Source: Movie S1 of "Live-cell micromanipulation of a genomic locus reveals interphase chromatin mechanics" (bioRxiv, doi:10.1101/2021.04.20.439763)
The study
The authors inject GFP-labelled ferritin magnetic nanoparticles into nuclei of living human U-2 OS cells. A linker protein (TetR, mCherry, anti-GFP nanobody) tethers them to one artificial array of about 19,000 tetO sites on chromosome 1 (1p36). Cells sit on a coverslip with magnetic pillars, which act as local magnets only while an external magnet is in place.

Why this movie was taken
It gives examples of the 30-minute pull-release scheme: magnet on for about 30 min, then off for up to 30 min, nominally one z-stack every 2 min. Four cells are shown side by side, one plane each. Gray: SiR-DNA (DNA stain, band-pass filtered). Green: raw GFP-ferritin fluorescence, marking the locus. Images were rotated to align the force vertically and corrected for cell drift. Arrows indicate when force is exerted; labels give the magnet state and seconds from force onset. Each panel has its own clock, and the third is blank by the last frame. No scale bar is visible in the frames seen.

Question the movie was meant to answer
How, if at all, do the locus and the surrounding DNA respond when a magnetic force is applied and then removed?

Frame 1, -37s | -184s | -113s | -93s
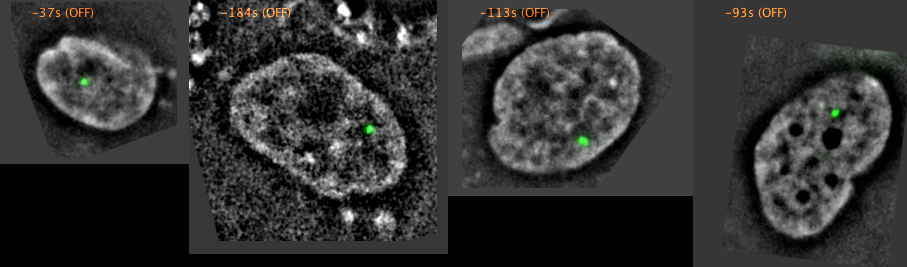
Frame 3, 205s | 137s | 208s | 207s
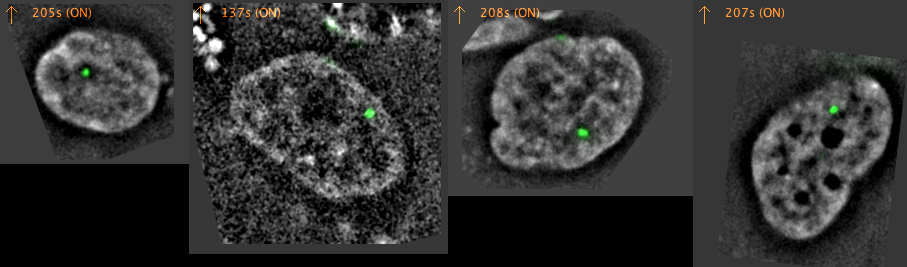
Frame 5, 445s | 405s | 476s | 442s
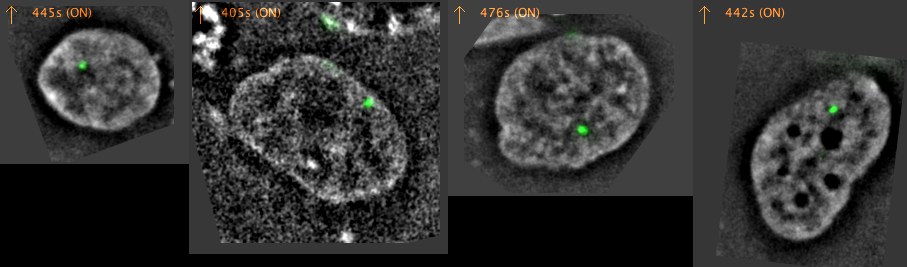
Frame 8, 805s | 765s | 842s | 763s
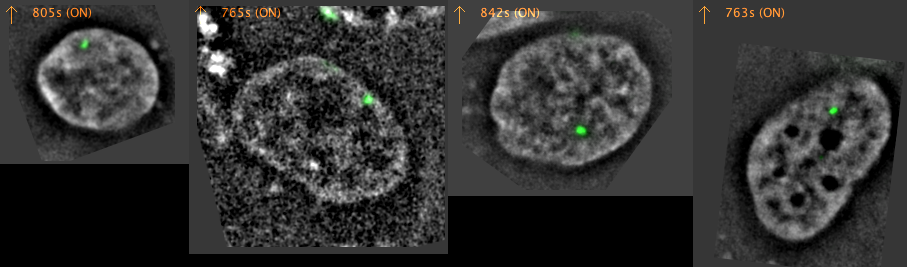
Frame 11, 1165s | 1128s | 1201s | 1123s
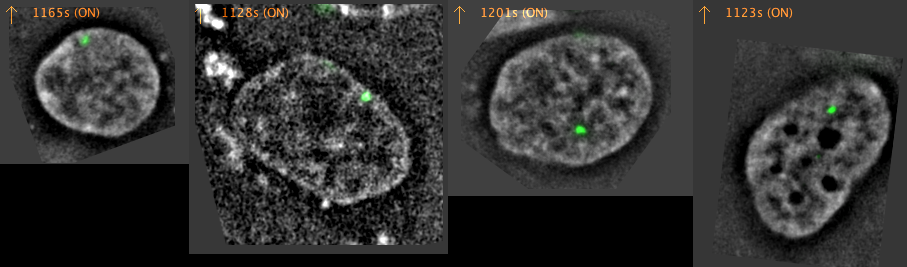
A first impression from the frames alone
The pulled locus pauses, then surges, instead of slowing smoothly. Frames: the locus is nearly still from 445 to 565 s, advances roughly a fifth of the nucleus's height by 805 s, then slows sharply. Its whole pull curve is S-shaped, with more of the travel delayed to mid-pull than in a decelerating creep. At 686 s the spot dims and the outline beside it dents; both edges then return. Established knowledge: an unentangled polymer pulled by constant force should move in a continuously slowing way. Inference: an entanglement, bridging contact or dense domain may have given way. Alternatively, force may have risen as the locus neared the pillar, or the locus may have moved through z. The recoil is smooth, so the unevenness belongs to the pull and not to the return.

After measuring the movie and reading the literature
A pulled gene locus lunges forward mid-pull
In one of eight cells pulled steadily by a magnet, a chromosome site that had been creeping ever more slowly jumped about 2.5 micrometres in four minutes while crossing a DNA-dense band, more than the published force predicts; the authors already plot the jump and mark the place as a hindrance, and its cause is untested.

What cannot be tested comes first. Nothing here identifies a cause: there is no perturbation, sampling is every two minutes, and I could not open the z-stacks. The event occurs once, in 1 of 4 cells in the movie and 1 of 8 published pulls.

A site pulled by a steady force should, if chromatin is a free chain, creep forward ever more slowly. This locus does so for nine minutes, with steps of 0.80, 0.39, 0.26, 0.63 and 0.18 um, then advances 1.25 and 1.27 um, then 0.32 and 0.11 um. Chromatin shows a net shift of at most one pixel over the surge, against 19.5 for the locus, and the authors' 3D track has the same shape. The surge is seen. The reported pause is not special: 0.18 um against 0.21 expected. The dimming and the dent appear at other times too.

Could rising force do it? The paper's force for this cell fell slightly before the surge and rose from about 0.22 to 0.34 pN during it. A chain fitted to the early motion and given that force moves 0.85 um, not 2.51; with late force raised by half it moves 1.67. Force alone falls short, but if true mobility is higher the evidence weakens, to P 0.07 over any window. The same scaled model also fails later, at the periphery and in recoil, so its numbers are rough.

The locus leaves a DNA-poor hole, reaches the flank of a dense band at 565 s, and crosses it during the surge. The band stays behind. Hindrance and release is my preferred reading, at about 50%. Against it, the locus was not lagging beforehand, so a single local obstacle is not enough; hindrance must have been spread over the early path (inference). Leftover nuclear deformation or tilt is the main rival.

The source already has most of this. Fig. 1D marks this point with an arrow, the text says motion is hindered where DNA density varies, and Fig. 2A plots the jump. A barrier is quantified only in the other cell, whose movie shows stalling then passage but no equal surge. Hops of pulled beads in nuclei were published in 2012 (PMC3471959). Left as new is one number from one cell: a surge about twice what the measured force explains. The authors' own force inference on the deposited trajectory would decide it.

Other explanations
Shares sum to 100% with the 50% above.
1. Nuclear deformation, rotation or tilt left by the manual drift correction, 25%. For: nucleus rounds up through the movie; spot dims at 686 s; single-interval block shifts reach 3 px; published force dips at 7.5-9.5 min while the locus advances in the nuclear frame, implying lab-frame nuclear motion (inference). Against: net block shift 0-1 px across the surge; authors tracked in 3D. Out-of-plane flow: untested, needs the z-stacks.
2. Force rise alone with a higher true mobility, 10%. For: force does rise during the surge. Against: 0.85 of 2.51 um predicted, 1.67 even with +50% late force. Not excluded under the 2.78x case (any-window P 0.07).
3. Thermal fluctuation on smooth creep, 7%. Against: same P values.
4. Active transport in addition to the magnet, 6%. For: needed force exceeds applied. No direct evidence; untested.
5. Display or splicing artefact, 2%. Only duplicate found is panel 3 frames 15-16.
Entanglement, bridging protein or dense-domain interface as the thing released are sub-cases of the best reading; the movie cannot separate them.

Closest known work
Nearest: the source preprint 10.1101/2021.04.20.439763 (opened): same cell, same hindrance mark, quantified barrier in a different cell. Left as new: only the estimate that this surge exceeds the free-chain prediction under the published force (n = 1).
PMC3471959, Hameed 2012 (opened): nearest independent paper. Same: probes pulled magnetically in living nuclei move by hops between confined patches, correlated with low chromatin compaction, ATP-dependent. Differs: inert micron-size beads above a yield force, HeLa, no tethered locus.
PMC12372515 (opened at relevant passages): review that cites the Keizer work as scale-free and stresses nuclear heterogeneity; no mention of this surge in the passages read.
PMC12254321 (not opened; abstract): chromatin heterogeneity and condensates. The Science 2022 version and Strom 2024 were seen only as citations in a check, so I cannot say whether the published version discusses this surge.

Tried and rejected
A true pause: not distinguishable from creep. Dimming and dent as event markers: non-specific. In-plane registration slip: rejected net over the surge, though single-interval shifts are noisy. Force rise alone: insufficient at early-fitted mobility even at +50%. My own earlier wording that the surge followed passage through the dense patch: wrong; the locus crosses the band during the surge. Same surge in other cells: 0 of 3 other panels and 0 of 7 other published traces at this size; panel 3 has a small step (3.2 px) with upper-nucleus blocks moving 2-4 px the same way but blocks beside the locus still. Movie S2: most pulls decelerate; single-frame steps of 1.0-1.5 um in P5 and P9 at magnet switching not counted; scale assumed from the published 7.7 um range. Whole-frame shift search too coarse; area threshold in a check unstable (5,700-10,500 px), not used. The Rouse model scaled to the early points also fails late: it over-predicts by 1.84 um at 1766 s, when the locus is at the periphery, and over-predicts the recoil, so its absolute values deserve caution.

